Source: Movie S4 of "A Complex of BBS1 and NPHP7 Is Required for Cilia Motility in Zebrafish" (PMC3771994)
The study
The authors inject antisense morpholinos into one-cell zebrafish embryos to reduce bbs1, nphp7.2 or both, then examine embryo development, the pronephros (embryonic kidney) and its cilia.

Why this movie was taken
It is part of a set filming cilia in live embryos along the pronephric tubule, in controls and knockdowns. This one shows the anterior part of the tubule in an embryo injected with bbs1 morpholino (0.5 mM); the methods say p53 morpholino was co-injected with all morpholinos. Embryos were about 55 hours post-fertilization, from the line Tg(βact:Arl13b-GFP), in which GFP labels cilia (shown here in grey/white). They were treated with BDM to remove interfering signal from blood flow and mounted in agarose. Single panel, confocal, 25× objective, acquired at 30 frames per second and replayed in real time; no clock is printed. Scale bar 10 µm. Cyan arrows, present in the first frame but not the last, were added by the authors to point to individual cilia.

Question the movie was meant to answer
How, if at all, do the cilia in the anterior pronephric tubule move in an embryo with reduced bbs1?

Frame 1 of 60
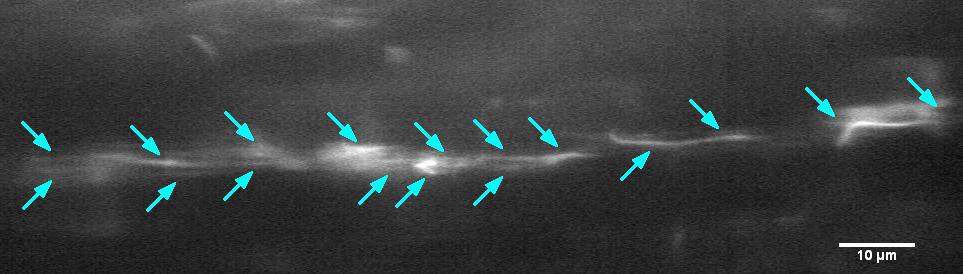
The pronephric tubule is a narrow epithelial tube whose cells project motile cilia into a shared lumen. In zebrafish at this age, single-ciliated cells are interspersed with multiciliated cells [PMC11545745]. Dynein motors slide the axonemal microtubule doublets to bend each cilium, and the resulting waves help drive fluid toward the cloaca. Bbs1 belongs to the BBSome, a coat-like complex that moves membrane proteins into and out of cilia; it is not part of the dynein machinery. The test is therefore whether reducing it alters beating, directly or through ciliary structure. BDM, a myosin inhibitor, should quiet the heart. Any pulse that survives would carry neighbouring structures together, whereas beating changes the shape of individual cilia.

In this knockdown embryo the tubule cells have still built cilia, and Arl13b, a ciliary membrane protein, still reaches them. The cilia lie lengthwise in a slim file; the tubule walls carry no label, so lumen width and any cyst cannot be judged here. Some cilia are sharply resolved and gently curved; elsewhere they overlap in a dense, bright bundle, possibly a multiciliated cell's tuft. Hazy stretches could be cilia sweeping during the exposure or simply lying out of focus. One frame cannot separate beating from paralysis, so motility remains open.

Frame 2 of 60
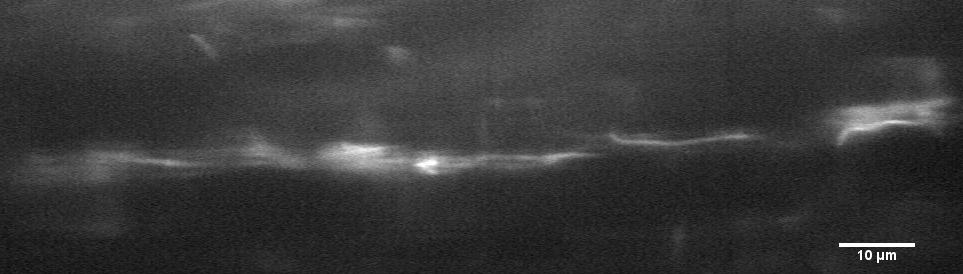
One cilium has already changed shape within 33 ms, while the others look still, so motility in this knockdown embryo may differ from cilium to cilium. In the bundle beyond the isolated cilium, the sharp strand starts as an elbow with a straight stretch behind it. One frame later only a short hook remains at its end, the stretch behind has sagged by about half a micron, and a gentle crest stands about 6 µm back. The isolated cilium keeps its shallow curve, and the bright tuft-like cluster keeps its position and forked outline. One step cannot show whether the change is rhythmic.

Normal zebrafish pronephric cilia are thought to beat at roughly 20 Hz or faster, so one frame interval should cover much of a cycle and usually catch a cilium in a different bend. If the other cilia stay this still, their dyneins are probably not producing effective bending, perhaps as an indirect effect of disturbed ciliary membrane traffic. A beat near the 30 Hz frame rate could mimic stillness. Crisp outlines alone do not argue against beating, because control cilia in this set can look equally sharp while bending; the hazier bundles remain uninformative.

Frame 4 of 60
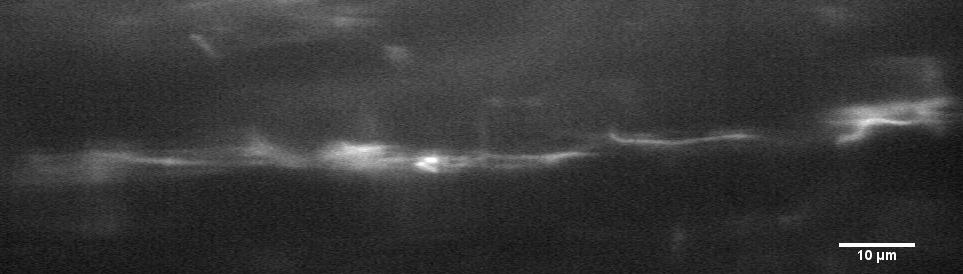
At least one cilium in this knockdown embryo is actively bending. In the bundle beyond the isolated cilium, the sharp strand changes from a low, stepped profile with a hooked end to a single pronounced S-shaped bend. Its crest shifts about 1 µm per frame toward the end nearer the isolated cilium, while that end stays roughly in place. This progressive reshaping fits a bend propagated by dynein-driven doublet sliding better than drift, because its neighbours stay put. Working dyneins are therefore present in this axoneme, and the shape change one frame earlier was probably part of the same movement.

The isolated cilium keeps its shallow curve, and the forked cluster only flickers, so motility looks uneven along the tubule. Some axonemes can evidently still bend with Bbs1 reduced, while others are probably stalled or moving too little to resolve. At 30 frames per second, the apparent speed and direction of the wave may be aliased, so beat frequency and any pumping remain unknown.

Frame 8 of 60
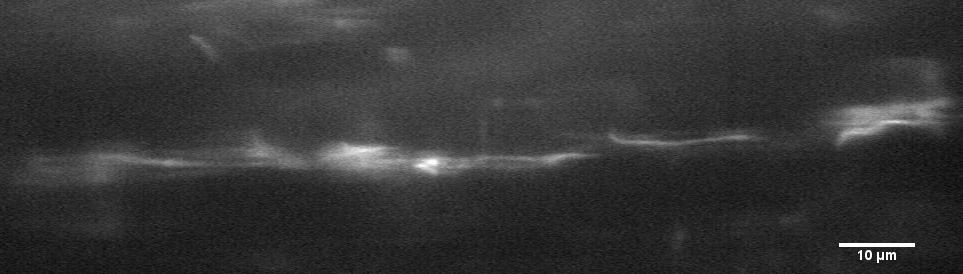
The moving cilium in this bbs1 knockdown embryo is probably beating repeatedly: one bend runs out at the end nearer the isolated cilium as another takes shape behind it. The S-bend's crest keeps shifting that way, now only about 0.6 µm per frame, and tightens into a sharp elbow near the end. The elbow then drops as a second step rises about 5 µm behind the end. This low, stepped form resembles the one about six frames earlier, as expected if dynein activity keeps switching between opposite sides of the axoneme.

A six-frame return would mean about 5 Hz, slow for these cilia, but true beats near 25 or 35 Hz would look the same, and at 25 Hz the wave would appear reversed. The crisp outline does not decide between these, because control cilia in this set can also look sharp in single frames while changing shape from one to the next.

The isolated cilium and the forked cluster hold their shapes, so the unevenness persists: probably stalled axonemes, or beating synchronized with the camera.

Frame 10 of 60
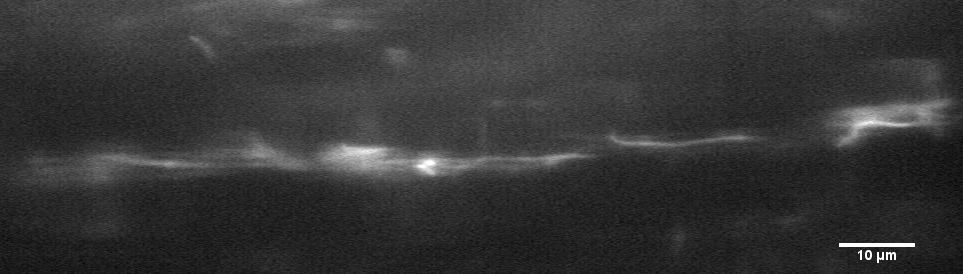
The moving cilium is carrying its next bend along the axoneme, which strengthens the case for repeated, dynein-driven beating despite reduced Bbs1. The step that had risen behind the previous elbow advances toward the end nearer the isolated cilium, by roughly 1.5 µm per frame, and steepens as the lower segment ahead of it shortens. The result is a single pronounced S-bend like the one six frames earlier, so a second phase of the cycle now appears to recur at the same interval.

That end barely moves as the bend approaches, as an end held by a basal body would. If it is the base, the bend appears to run tip to base, whereas ciliary bends usually start at the base; that would favour the aliased, near-25 Hz reading over slow beating. If it is the tip, the direction is ordinary. The frames do not identify which end is anchored.

The isolated cilium and forked cluster remain essentially unchanged, so motility still looks uneven.

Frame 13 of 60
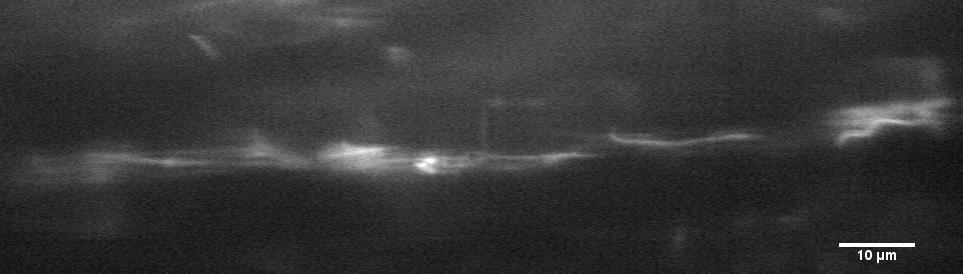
The moving cilium in this bbs1 knockdown embryo completes another apparent cycle, so its dyneins and their switching control still support sustained, rhythmic bending. The S-bend runs toward the end nearer the isolated cilium and sharpens into an elbow there. The elbow then flattens while a new step rises behind it, restoring the low, stepped profile seen five frames earlier. The change is uneven: the bend slows near that end, then the next step appears largely within one frame.

With the earlier returns at about six frames, the apparent rhythm is 5 to 6 Hz, or a true beat near 24 to 25 or 35 to 36 Hz if aliased. The regularity argues against random twitching, but not between these rates or wave directions.

The isolated cilium still holds its curve. Staying camera-locked this long would require a beat within a fraction of 1 Hz of 30 Hz or a multiple, so arrest or very weak bending is now likelier there.

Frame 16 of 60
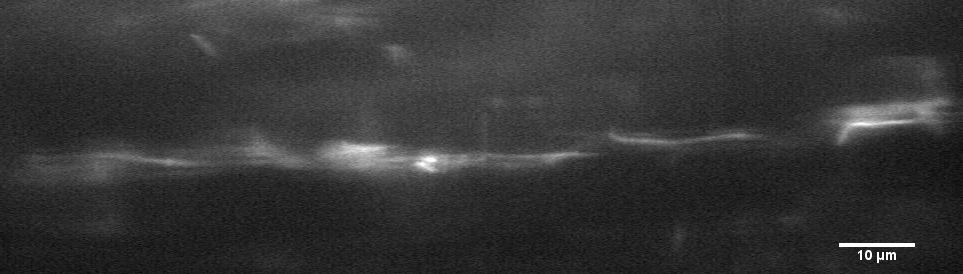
The moving cilium carries its third recorded bend along the axoneme, so its dynein-driven rhythm is holding with Bbs1 reduced. The step advances toward the end nearer the isolated cilium by about 1 to 1.5 µm per frame. The low segment ahead of it is used up, leaving a sharp elbow close to that end, which itself shifts by less than about half a micron. The elbow form returns roughly five frames after the last one, in line with the earlier spacing. Behind the elbow, the axoneme straightens over about 8 µm, so curvature is confined to a short zone.

The isolated cilium, the forked cluster and even structures outside the tubule sway sideways together by about 0.3 µm, returning after roughly ten frames, near 3 Hz. Hearts in 48 to 72 hour zebrafish embryos beat at about 137 to 171 per minute [PMC13262856], or 2.3 to 2.9 Hz, so this is probably a pulse that BDM did not fully stop. It cannot produce the moving cilium's micron-sized, faster reshaping. It does explain the isolated cilium's small shifts, which are displacement of an almost rigid shape rather than bending. True frequency and wave direction of the moving cilium are still unresolved.

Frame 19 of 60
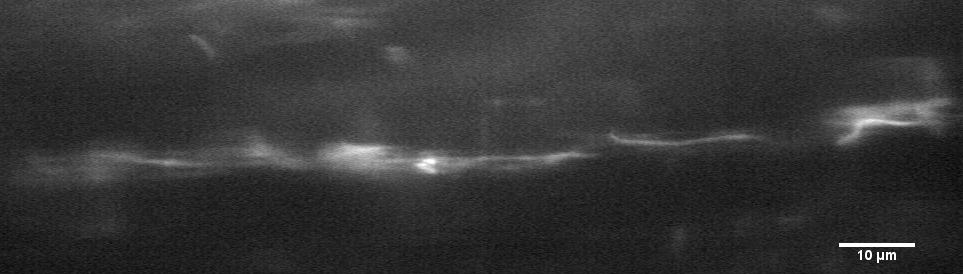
The moving cilium launches another bend while the previous one is still running out, so dynein-driven sliding bends its axoneme in more than one place at once despite reduced Bbs1. After the tight elbow, a new crest rises about 5 µm behind it while the old bend remains as a short hook at the end nearer the isolated cilium. The crest then advances about 2 µm, then 1 µm, per frame and steepens into the S-bend. Behind it, the previously straight stretch now tilts the opposite way, as expected if bends of alternating curvature follow each other.

Like bends about 5 µm apart imply a wavelength near 5 µm, which fits the recurrence every four to six frames at roughly 1 µm per frame. This looks like a travelling wave rather than stiff rocking, although overlapping cilia could contribute to the stepped outline. Aliasing still hides true frequency and direction.

The isolated cilium and forked cluster show only flicker-sized changes, so motility still looks uneven.

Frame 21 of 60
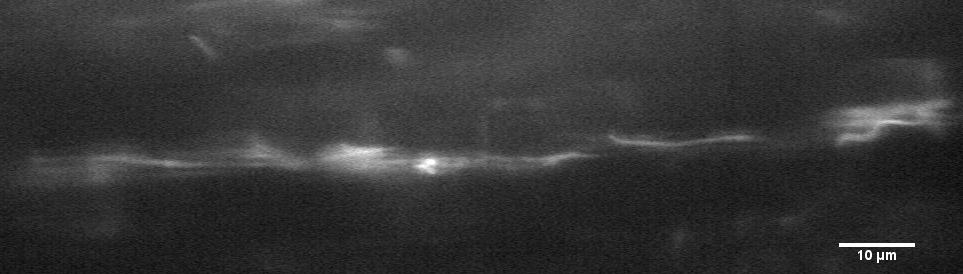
The moving cilium finishes one bend and shows the next, so its dyneins keep cycling with Bbs1 reduced. The S-bend tightens into an elbow near the end beside the isolated cilium. One frame later, that segment lies flat and a new step stands almost 4 µm farther back, while the end shifts by less than half a micron.

The low, stepped profile now returns after about four frames, against five or six earlier. The apparent rhythm is therefore nearer 7 Hz, or a true beat near 23 or 37 Hz if aliased, and the beat may be drifting slightly. The abrupt reset also fits a single bend travelling nearly 4 µm away from the steady end in one frame. That would be base-to-tip propagation near 23 Hz if this end is anchored, which I find more plausible, though unproven.

A second, much weaker movement has also emerged. A faint cilium leaving the forked cluster toward the isolated cilium swings back by nearly 0.3 µm. Its swings have come about eight frames apart, near 3.6 Hz or an alias of it, distinct from the shared pulse, so it probably bends feebly. The strand beyond it and the isolated cilium keep their shapes.

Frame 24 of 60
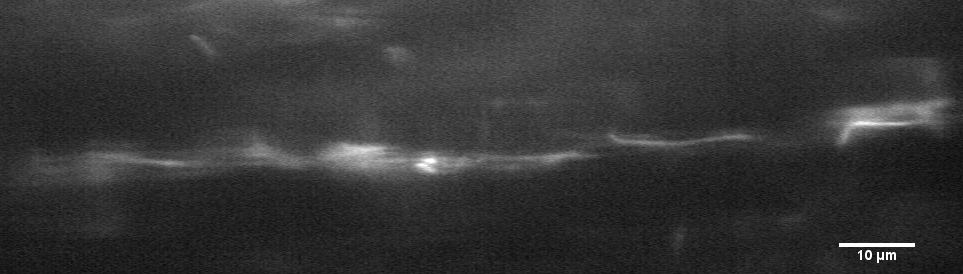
The moving cilium carries another bend to the end beside the isolated cilium, so dynein-driven cycling continues with Bbs1 reduced. The step advances by 1 to 2 µm per frame, ending as a sharp elbow while the end itself moves by about half a micron. Behind it, the tilted axoneme levels into a straight stretch about 8 µm long.

The elbow recurs four frames after the last one, as that one did, so the recent apparent rhythm is about 7.5 Hz, or near 22.5 or 37.5 Hz if aliased. With a wavelength near 5 µm, a 22.5 Hz wave would run about 3.75 µm per frame in the opposite direction. The segment between crest and end looked broader and dimmer than the straight stretch before the elbow formed, probably because it swept during the exposure, though defocus could do the same.

The isolated cilium holds its curve. The strand between it and the forked cluster keeps its form too, once the pulse-like sway it shares with its neighbours is set aside.

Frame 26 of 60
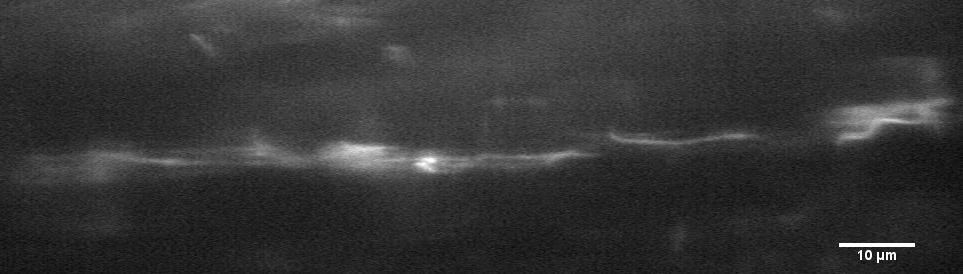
The moving cilium runs out one bend and reveals the next, so its dyneins keep up rhythmic bending with Bbs1 reduced. The elbow first stays beside the steady end, within about half a micron of its earlier position, and softens as the straight stretch behind it tilts. A gentle new crest is already visible nearly 6 µm farther back. One frame later the terminal segment lies nearly flat and a steep step stands behind it, with its crest almost 4 µm from the old elbow.

The stepped form returns about five frames after the last one, so the rhythm is again near 6 Hz, or about 24 or 36 Hz if aliased. The early crest could itself have advanced nearly 2 µm, so the reset need not be one bend leaping away from the steady end. That weakens my earlier preference for base-to-tip travel near 23 Hz.

The isolated cilium and forked cluster remain essentially unchanged, so motility still looks uneven.

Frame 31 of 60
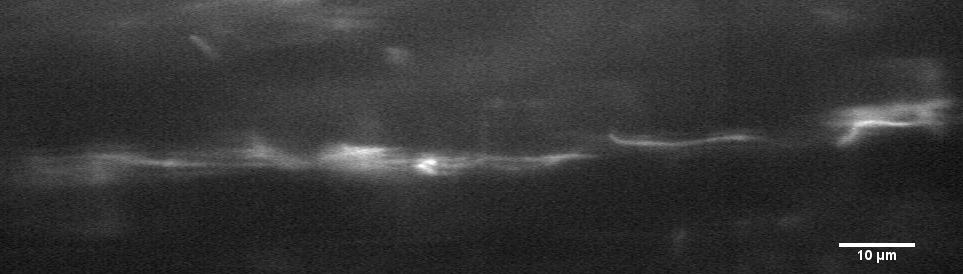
The moving cilium completes one bend and carries another most of the way to the end beside the isolated cilium, so its dyneins still drive regular bending with Bbs1 reduced. The crest advances about 2 µm and then 1 µm, forming an elbow. In the next frame a new step stands nearly 4 µm farther back, above a flat terminal segment, then advances in its turn. The end shifts by less than half a micron throughout.

The elbow again recurs after four frames, and the final shape nearly matches that of four frames earlier. My last estimate, near 6 Hz, was therefore too low: successive resets five and then three frames apart average to 7.5 Hz, or about 22.5 or 37.5 Hz if aliased. Compared with the earlier five-to-six-frame returns, the true beat may have slowed slightly if near 22.5 Hz, or quickened under the other readings.

The isolated cilium rides the shared pulse-like sway without changing its curve; the forked cluster's outline holds as well.

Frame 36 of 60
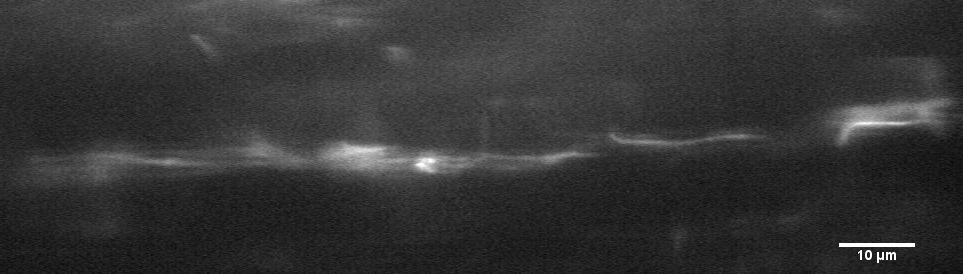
The moving cilium runs out one bend and brings the next to the same place, so its dyneins are now switching with a very steady rhythm despite reduced Bbs1. The elbow beside the steady end returns after exactly four frames, the fifth such elbow in a row at that spacing, and the S-bend one frame before it repeats too. This holds the apparent rhythm at 7.5 Hz, or about 22.5 or 37.5 Hz if aliased, with no further drift.

As the old elbow flattens, a shallow crest already stands 5 to 6 µm behind it. The crest advances just over 1 µm in each of two frames and then about 2 µm, steepening as it goes. Curvature is therefore greatest near the end that hardly moves. An anchored base could hold that end, but so could the narrow lumen confining a tip, so polarity remains open.

The isolated cilium and forked cluster still show only flicker-sized changes.

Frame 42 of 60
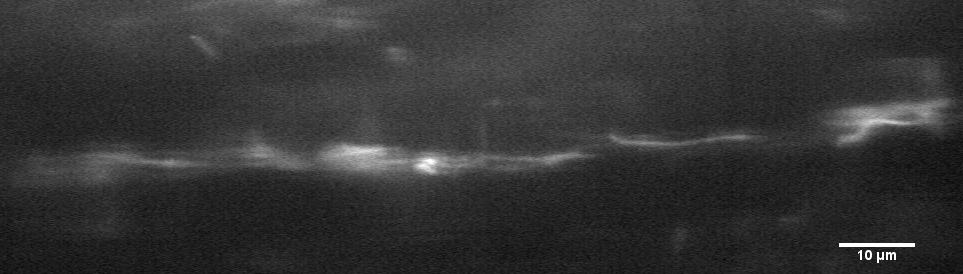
The moving cilium completes one more full cycle and is halfway through the next, so its dyneins hold a near-constant rhythm with Bbs1 reduced. The elbow beside the steady end returns after four frames. A step then stands about 4 µm farther back and advances again by about 1.3 to 1.6 µm per frame, fairly evenly this time.

The latest S-bend may be slightly ahead of its counterpart four frames earlier: the crest lies about half a micron closer to the steady end, and the formerly flat terminal segment is already sloping. If that holds, the apparent rhythm is just above 7.5 Hz, or slightly below 22.5 or above 37.5 Hz if aliased. Bend size shows no obvious decline, so this axoneme is not visibly tiring.

The isolated cilium moves only with the shared pulse-like sway; apart from that, its shape varies by less than 0.05 µm, so it is effectively immobile unless locked to the camera. The forked cluster holds its place. Motility still looks uneven.

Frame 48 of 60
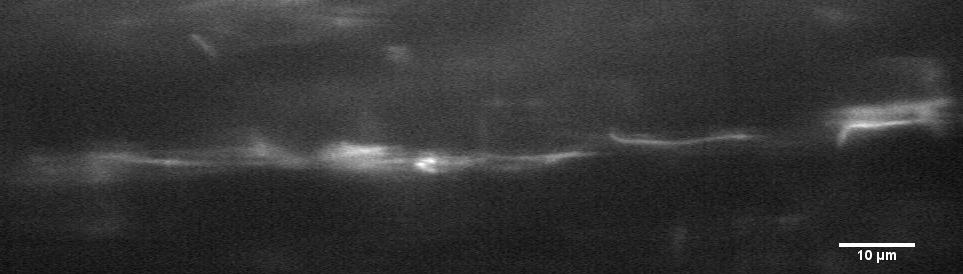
The moving cilium brings two more bends to the end beside the isolated cilium, four frames apart, so its dyneins keep a stable rhythm with Bbs1 reduced. The two elbows nearly match, as do the S-bends just before them. However, the earlier S-bend had a sloping terminal segment, while its counterpart four frames later has a flat one. The slight phase advance I suggested last time therefore does not hold up; the rhythm is best left at 7.5 Hz, or about 22.5 or 37.5 Hz if aliased.

Between the elbows, a new crest stands about 5 µm behind the remnant of the old bend, still a small hook at the steady end. Two like bends on one axoneme again support a wavelength near 5 µm, and a wave rather than a stiff, hinged swing. Wave direction stays unresolved.

The isolated cilium and forked cluster show only flicker-sized changes, so this beating axoneme cannot stand for its neighbours.

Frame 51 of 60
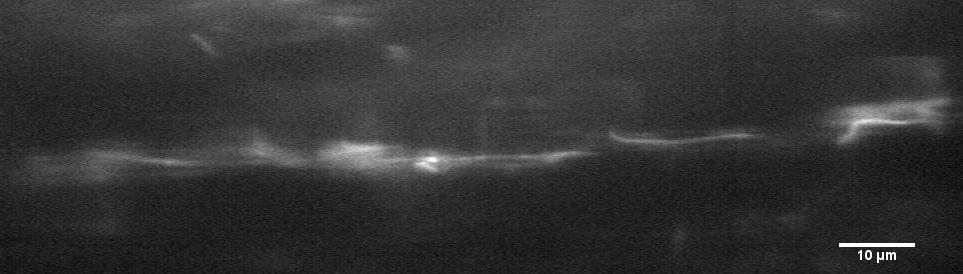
The moving cilium runs most of the way through another cycle, so its dyneins are still bending it rhythmically with Bbs1 reduced. After the elbow, a new crest stands about 4 µm farther back, above a low, sloping terminal segment. It then shifts roughly 2 to 2.5 µm toward the steady end, but only about half a micron in the next frame, leaving an S-bend that should become an elbow if the four-frame rhythm holds.

Because the rhythm is steady, each frame samples about a quarter-cycle, so these unequal steps probably mean that the bend itself changes speed along the axoneme, slower near the steady end. If the real beat is near 22.5 Hz, the order reverses: a bend would grow slowly beside that end, then speed away. In other flagella, bends often develop near the base before travelling, so this fits an anchored base there, but a bend slowing toward a confined tip fits too.

The isolated cilium and forked cluster show no change beyond flicker.

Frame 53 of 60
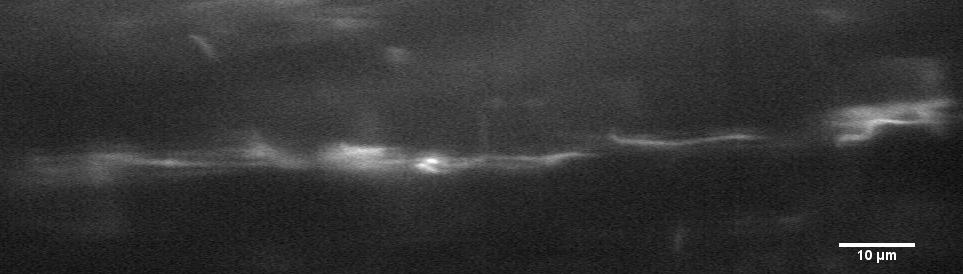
The moving cilium finishes its bend on schedule and carries the next one in behind it, so its dynein-driven rhythm still holds with Bbs1 reduced. The S-bend's crest shifts just over 1 µm and sharpens into the predicted elbow beside the steady end. A gentle crest about 6 µm farther back is already visible. One frame later, the terminal segment is nearly flat and a steep step about 2 µm high stands almost 4 µm from the old elbow, while the end shifts by less than half a micron.

If the gentle crest becomes that step, it advances roughly 2.5 µm, faster than the bend finishing ahead of it. This again fits slower bend movement near the steady end. The wider spacing suggests a wavelength of 5 to 6 µm, since bends probably crowd together there. The aliased, reversed reading remains possible.

The isolated cilium and forked cluster change no more than flicker, so motility still looks uneven.

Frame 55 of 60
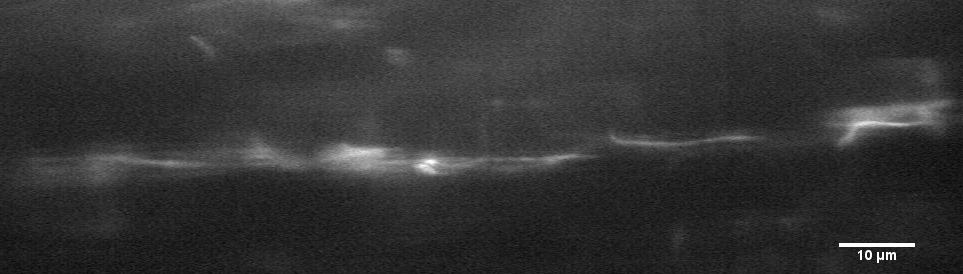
The moving cilium carries its bend toward the steady end on schedule, so its dynein-driven rhythm persists with Bbs1 reduced. The crest advances by roughly 1 µm or slightly more in each frame, ending in an S-bend close to its four-frame-earlier phase. These even steps weaken my earlier claim that bends consistently slow near that end; the slowing is at best variable.

The reverse bend ahead of the crest is lost: the terminal segment turns from nearly flat to roughly 45°, while its end moves only about 0.3 µm per frame. A basal body usually constrains angle as well as position, so this pivoting tilts me toward a tip confined by the lumen. That would make the apparent wave base-to-tip, at 7.5 or 37.5 Hz. A flexible base, or one hidden out of focus, could still allow the 22.5 Hz reading.

The isolated cilium and forked cluster barely change, and the strand between them shows no shape change beyond the shared pulse-like sway.

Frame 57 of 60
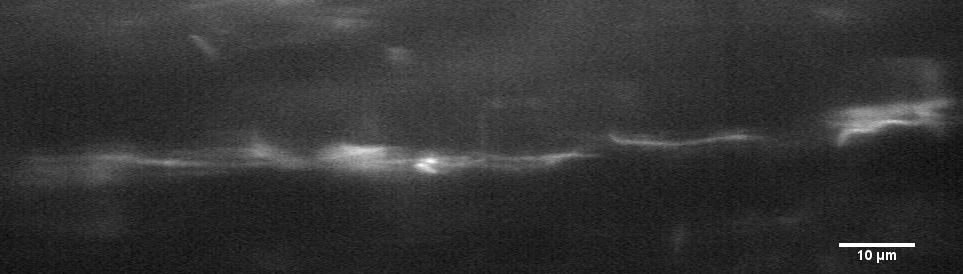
The moving cilium brings its bend to the steady end and begins to show the next, so its dynein-driven rhythm continues with Bbs1 reduced. The crest shifts about 1 µm and tightens into an elbow, with a straight stretch of roughly 8 µm behind it, four frames after the last elbow. One frame later, that stretch has curved into a gentle crest about 6 µm farther back, while a short, softened remnant of the old bend persists at the end.

Four frames earlier, the cilium had already reached a steep step with a flat terminal segment, so this cycle seems to lag slightly. Similar lags and advances have come and gone, and probably reflect small phase wobble around an apparent 7.5 Hz. Two coexisting bends again fit a travelling wave with a 5 to 6 µm wavelength, but the direction remains open.

The isolated cilium and the strand beside the forked cluster are carried by the shared pulse-like sway but do not measurably reshape, so their stillness beside an active axoneme persists.

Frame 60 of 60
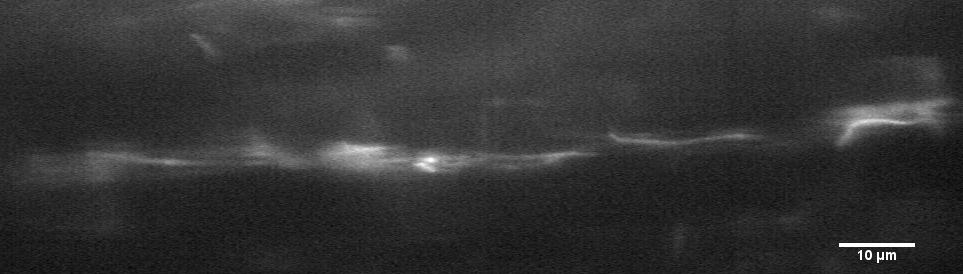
The moving cilium carries one more bend to the steady end, so its dyneins sustain rhythmic bending to the end of this two-second record with Bbs1 reduced. The gentle crest advances nearly 2 µm to form a steep step above an almost flat terminal segment, then moves another 1 to 2 µm per frame into an elbow. That elbow comes four frames after the last but is still rounded, so the slight lag may partly persist within an apparent 7.5 Hz rhythm.

The terminal segment again pivots, to about 50°, around an end that shifts by only a fraction of a micron. This modestly supports a confined tip and base-to-tip travel, but anchorage and aliasing remain unresolved.

The isolated cilium stays effectively rigid and the forked cluster keeps its outline, while the faint cilium leaving the cluster has gone on swinging by no more than about 0.4 µm. Reduced Bbs1 therefore did not abolish beating here, but strong bending is confined to one bundle. Without a control or a measure of knockdown, this movie alone cannot attribute that to Bbs1 loss.

